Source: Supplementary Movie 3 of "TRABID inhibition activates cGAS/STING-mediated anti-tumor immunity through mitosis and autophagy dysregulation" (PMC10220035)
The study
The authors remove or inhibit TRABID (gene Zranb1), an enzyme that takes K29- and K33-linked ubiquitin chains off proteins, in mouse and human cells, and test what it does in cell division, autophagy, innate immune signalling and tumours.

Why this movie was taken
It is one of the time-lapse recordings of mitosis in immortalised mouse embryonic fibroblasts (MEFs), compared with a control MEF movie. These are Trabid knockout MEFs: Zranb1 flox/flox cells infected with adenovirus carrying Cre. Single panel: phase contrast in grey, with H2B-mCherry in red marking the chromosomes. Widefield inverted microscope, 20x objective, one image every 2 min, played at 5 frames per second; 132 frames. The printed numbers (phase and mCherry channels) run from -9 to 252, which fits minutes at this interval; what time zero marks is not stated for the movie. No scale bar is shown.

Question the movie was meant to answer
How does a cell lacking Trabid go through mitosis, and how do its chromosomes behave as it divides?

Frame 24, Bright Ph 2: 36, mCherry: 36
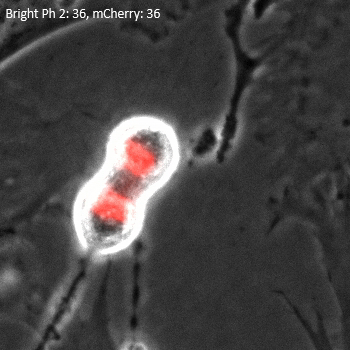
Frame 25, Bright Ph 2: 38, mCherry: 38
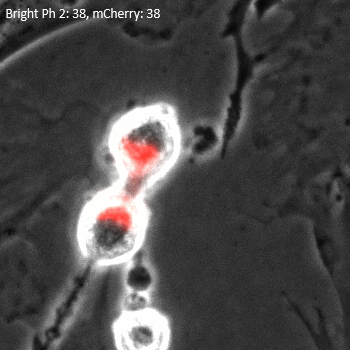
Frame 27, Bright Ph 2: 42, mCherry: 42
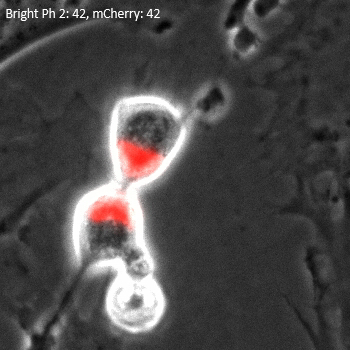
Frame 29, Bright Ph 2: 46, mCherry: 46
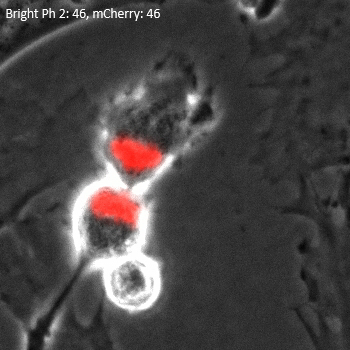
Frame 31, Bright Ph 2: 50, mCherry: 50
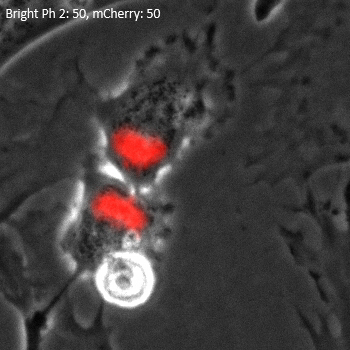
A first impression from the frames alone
A broad zone of chromatin fills the anaphase midzone, then thins to a trace with one brighter spot. At 34-36 min H2B-mCherry spans much of the width between the two sister masses rather than forming one fine thread. At 38 min it is squeezed into the neck with a brighter spot near the second mass, and by 42 min little remains. The study's control MEF has an almost empty midzone at the same separation. The width suggests several trailing arms or threads blurred together, as in a general failure to resolve sisters, more than a single dicentric bridge. Yet only one small dot is seen near the neck afterwards, so most of this chromatin must be drawn back or thinned below detection. The number of threads and any link to Trabid loss are inference.

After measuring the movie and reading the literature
A chromosome bridge, blurred wide, that mostly vanishes
In one mouse cell lacking the enzyme Trabid, chromosome material stretches between the two halves as the cell divides; this is the "chromosome bridge" the authors already show for this same cell, and most of it is lost from view within about six minutes, leaving a small dot.

First, what could not be tested: strand number, cause and any dependence on Trabid need raw confocal stacks, markers and rescue cells. What follows is one division of one cell, set against one control MEF and one control HeLa division.

As this knockout fibroblast enters anaphase, chromosome material remains between its separating halves. I subtracted green from red, recovering the H2B label wherever red is not clipped; summed label agrees before and after division (518k and 538k), so the scale holds outside the bright phase halo.

At 34 min one strand crosses the midzone, about twice as bright as its flanks. Much of the band beside it is what blur from two near masses would give, with a modest excess on one side. The control also has a central ridge at that early stage, though it falls away smoothly, so 34 min is weak evidence for anything broad. At 36 min the case is stronger: a plateau of 20-57 units where pole-side blur predicts 0-15 and the control at equal separation reads 4-11. The blur test errs by up to about 15 units in the control, the control's gap is wider, and this movie's black level is cut; together these are unlikely to supply the excess. At 38 min the signal lies in the neck, and the brighter spot beside clipped halo is not secure. By 42 min little is visible, partly because the halo hides it.

At most about 6% of the label lay in the gap at 36 min. Later a dot of 0.6-1.2% lies by the lower nucleus, joined by a fainter one, and the daughters are even (273k and 263k). Most bridge chromatin was pulled back or thinned below detection; that is inferred.

The reading of many arms in a general resolution failure cannot be settled. Widening from 16 to 25 px favours more than one strand, but a single bridge spread by defocus remains possible, and the large nucleus leaves ploidy open. None of the four other movies repeats the form.

It is not new. Fig. 1a shows this very cell, with an arrowhead on the 34-min bridge and micronuclei marked later. Fig. 1e counts bridges in knockouts, and in about 9% of controls, so one cell cannot show cause. The authors link Trabid loss to unstable Aurora B and Survivin. Similar bridges follow loss of SRBD1 or Profilin 1. What is added is only a measurement: real excess at 36 min, much blur at 34 min.

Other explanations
1. One dicentric or other single bridge, widened by defocus or by movement. Not excluded, about 25%. For: one dominant strand, one main dot. Against: wider and flat along the axis at 36 min.
2. Blur from the two masses only. Explains much of frame 23 width; fails at frame 24 (20-57 v 0-15 predicted). Caveats: cut black level, narrower gap than in the control, test error about 15 units. About 7%.
3. Free H2B-mCherry or overlay artefact. Against: cytoplasm on the pole side reads 0-2 in frame 24 and the gap centre is hardly clipped. About 3%. Part of the later fading is halo clipping.
As causes of the bridge, none tested:
4. General failure to resolve sister arms. About 12%. Against: the daughters separate fully and evenly within minutes.
5. Large or polyploid cell: nucleus 9,376 px v 6,873 in the control, H2B 518k v 405k. Both the number of chromosomes and the depth of blur could rise. H2B expression varies between cells, so ploidy is unknown; it weakens any attribution to Trabid from this cell.
6. Background bridge unrelated to Trabid: about 9% of control MEFs have bridges (Fig. 1e, read from the bar), so one cell cannot show cause.

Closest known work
Nearest: PMC10220035 (opened), the same cell and event, named and counted. Left as new: only a measurement of width against blur and of the fading, in one cell.
PMC11830093 (opened): SRBD1 loss, H2B-mCherry live imaging; chromatin bridges, lagging chromosomes, anaphase failure, with reduced topo II on chromosomes. Same kinds of defect, cause tested; different protein.
PMC9813376 (opened): Profilin 1 loss; anaphase bridges, micronuclei, cytokinesis failure in H2B-mCherry RPE1 cells.
PMC7464157 (opened, a check, review): chromatin bridges may evolve into ultrafine bridges; fits the fading but not tested here.
PMC4855533, PMC9700735 (abstracts only): Aurora B abscission checkpoint; PICH remodelling nucleosomes under tension.

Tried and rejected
Frame 23 width at face value: rejected, most of it is near the level pole-side blur gives. The frame-25 spot as a discrete body: rejected, red is clipped around it. Whole-cell red sums as a measure of retraction: rejected, clipping removes up to about 60%. Automatic dot finding: one detector missed the obvious dot in frames 34-37 and 49, the other also picked up spots at nuclear rims; dot identity rests on the images. Not run, because raw unsaturated stacks do not exist here: strand counting, markers, rescue, more cells.

